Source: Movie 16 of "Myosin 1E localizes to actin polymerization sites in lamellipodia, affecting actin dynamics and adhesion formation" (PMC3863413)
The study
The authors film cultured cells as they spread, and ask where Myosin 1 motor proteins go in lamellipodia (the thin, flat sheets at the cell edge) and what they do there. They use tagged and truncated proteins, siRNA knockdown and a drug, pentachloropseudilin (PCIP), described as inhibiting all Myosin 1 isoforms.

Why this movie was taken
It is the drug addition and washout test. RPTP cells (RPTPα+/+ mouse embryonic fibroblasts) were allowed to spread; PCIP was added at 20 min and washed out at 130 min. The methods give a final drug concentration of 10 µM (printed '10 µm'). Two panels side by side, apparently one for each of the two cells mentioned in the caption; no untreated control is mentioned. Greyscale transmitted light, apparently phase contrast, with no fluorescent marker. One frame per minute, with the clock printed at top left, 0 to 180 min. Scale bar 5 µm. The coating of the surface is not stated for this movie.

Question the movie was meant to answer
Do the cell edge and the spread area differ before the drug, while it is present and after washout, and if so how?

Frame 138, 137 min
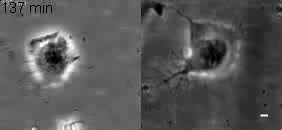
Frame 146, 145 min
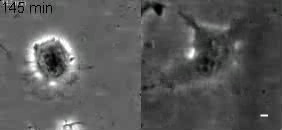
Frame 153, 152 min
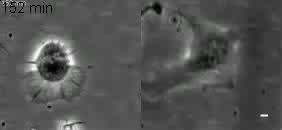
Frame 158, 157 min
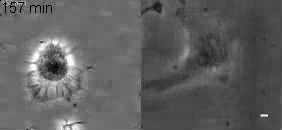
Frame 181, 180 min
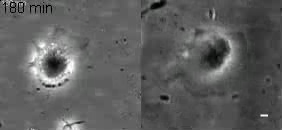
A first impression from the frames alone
Washout gives a pulse of protrusion that both cells lose within about 40 min. Seen: both cells protrude at 141-149 min. The left fan is still broad at 157 min, then condenses from about 161 min and is a small beaded arc by 174-180 min. The right cell's lower strand draws in over 165-172 min and its body rounds with a bright rim by 180 min. Both cells therefore rise and fall on a similar schedule, in contrast to the slow decline in drug. Inference: medium exchange or sudden motor recovery may trigger a transient burst that is not stabilised, perhaps because adhesion or myosin II balance has not recovered. A response to fresh medium alone would also fit. Simple reversal would predict area that holds.

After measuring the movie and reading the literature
After drug washout, cells move protrusions around the edge
In both filmed cells the first thin sheets pushed out after drug washout pull back within about half an hour while new sheets form elsewhere on the edge; one cell clearly stays more spread, and for the other it cannot be told.

Two cells, no vehicle exchange and no marker: the cause of what follows is untested.

The first reader saw both cells protrude after PCIP washout and lose the gain within about 40 min. The first part is right in 2 of 2 cells. After blank frames at 131-136 min, the left cell throws out a lower fan at 144-149 min and the right cell a lower-left strand and lower sheet at 140-150 min. These sheets withdraw: the left fan's edge falls from about 43 to 28 px from the cell centre between 150 and 180 min, and the right cell's lower sheet is back by about 162 min.

The joint collapse is not there. In 2 of 2 cells a new sheet forms elsewhere. The left cell grows one at its top and upper right from about 164 min; local texture there rises about fourfold while an empty area stays nearly flat. The right cell opens a second sheet at its upper right from 157-165 min, though texture does not confirm that one, and a third below from about 172 min, outside the bright rim that looked like rounding.

Area divides the cells. Hand traces, with perhaps 20% error, give the right cell 1363, 2684 and 2208 µm² at 130, 165 and 180 min, and the left 1186, 1485 and 1389 at 130, 149 and 180. Automated left area at 176-180 min is 0.96 to 1.09 times its 137-141 min value depending on threshold. So the right cell stays spread; the left may have lost its gain, as the first reader thought.

The paper says washout restored area. Fig. 7I, one cell, shows peaks near 148 and 161 min and about 1750-1900 µm² to about 175 min. The timing fits the right cell, an inference. The waves are plotted but not discussed in what I read, and the supplement adds only a still and a caption.

I read this as resumed but locally unstable lamellipodial activity. The paper describes advance-and-contract cycles in spreading cells; cyclic and site-switching protrusion are known at other scales or in other cells. It may exceed normal fluctuation, since the paper reports little in paxillin controls. Fresh medium may contribute: protrusion also follows the exchange that added drug, though those cells were still spreading. Failed recovery of adhesion or myosin II is not shown. What remains is a caution: one plotted cell recovers; the other recovers less clearly.

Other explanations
1. Fresh medium/flow evokes the first wave whatever the drug does (about 35% as a contributor; compatible with the best description). For: the other exchange in the film, drug ADDITION at 20 min, is also followed by protrusion: left cell's lower-left edge goes out ~30-42 min, then declines slowly; Fig. 7I peaks at ~53 min with drug present. Imaging medium has 10% serum. Against: cells were still spreading at 20 min; untested without a vehicle exchange.
2. First reader: burst not stabilised because adhesion or myosin II has not recovered, both cells losing the gain (about 15%). For: left fan forms dark ribs and retracts in ~30 min; left area near its washout value by 180 min; PCIP keeps paxillin adhesions round. Against: new sheets to 180 min in 2 of 2 cells; right cell keeps area. The mechanism has no measurement here.
3. Phototoxicity, sickness or focus change (about 10%). For: bright rims, debris, focus jumps. Against: new sheets at 164-180 min.
4. Right cell's bright rim as loss of spreading: rejected, the sheet edge lies outside it.

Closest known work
Nearest: PMC3863413 (source; passages read, Figs 5 and 7 viewed): same cells and washout, recovered area for one cell, waves plotted but not discussed.
PMC4167701 (passages opened): fibroblast lamellipodia on fibronectin cycle between protrusion and retraction, dependent on MLCK; same kind of behaviour, but tens of seconds and ~1 µm, against ~30 min and ~10 µm here; no washout.
PMC4484447 (passages opened): after serum stimulation protrusions are non-directional or repeatedly change direction; similar switching, but Synpo2-expressing PC3 cancer cells.
PMC2797395 (abstract only, not opened): myosin IIA/IIB in lamellipodial fate during spreading.
Searches for PCIP washout or medium-exchange pulses gave no match. Left as new: only the site-switching of sheets after PCIP washout, and the weaker recovery of the left cell, in two cells.

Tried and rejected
First left-cell segmentation printed nothing; rerun includes the halo, fails before 131 min, and gives a net change that depends on threshold. No automatic outline for the right cell (neighbour, uneven background, compression); single hand traces used. Texture box for the right cell's upper-right sheet was uninformative. Pixel matching of Fig. 7J to a kymograph not attempted. Bright rim as collapse rejected. My earlier statement that neither cell loses its area was too wide and is withdrawn for the left cell.

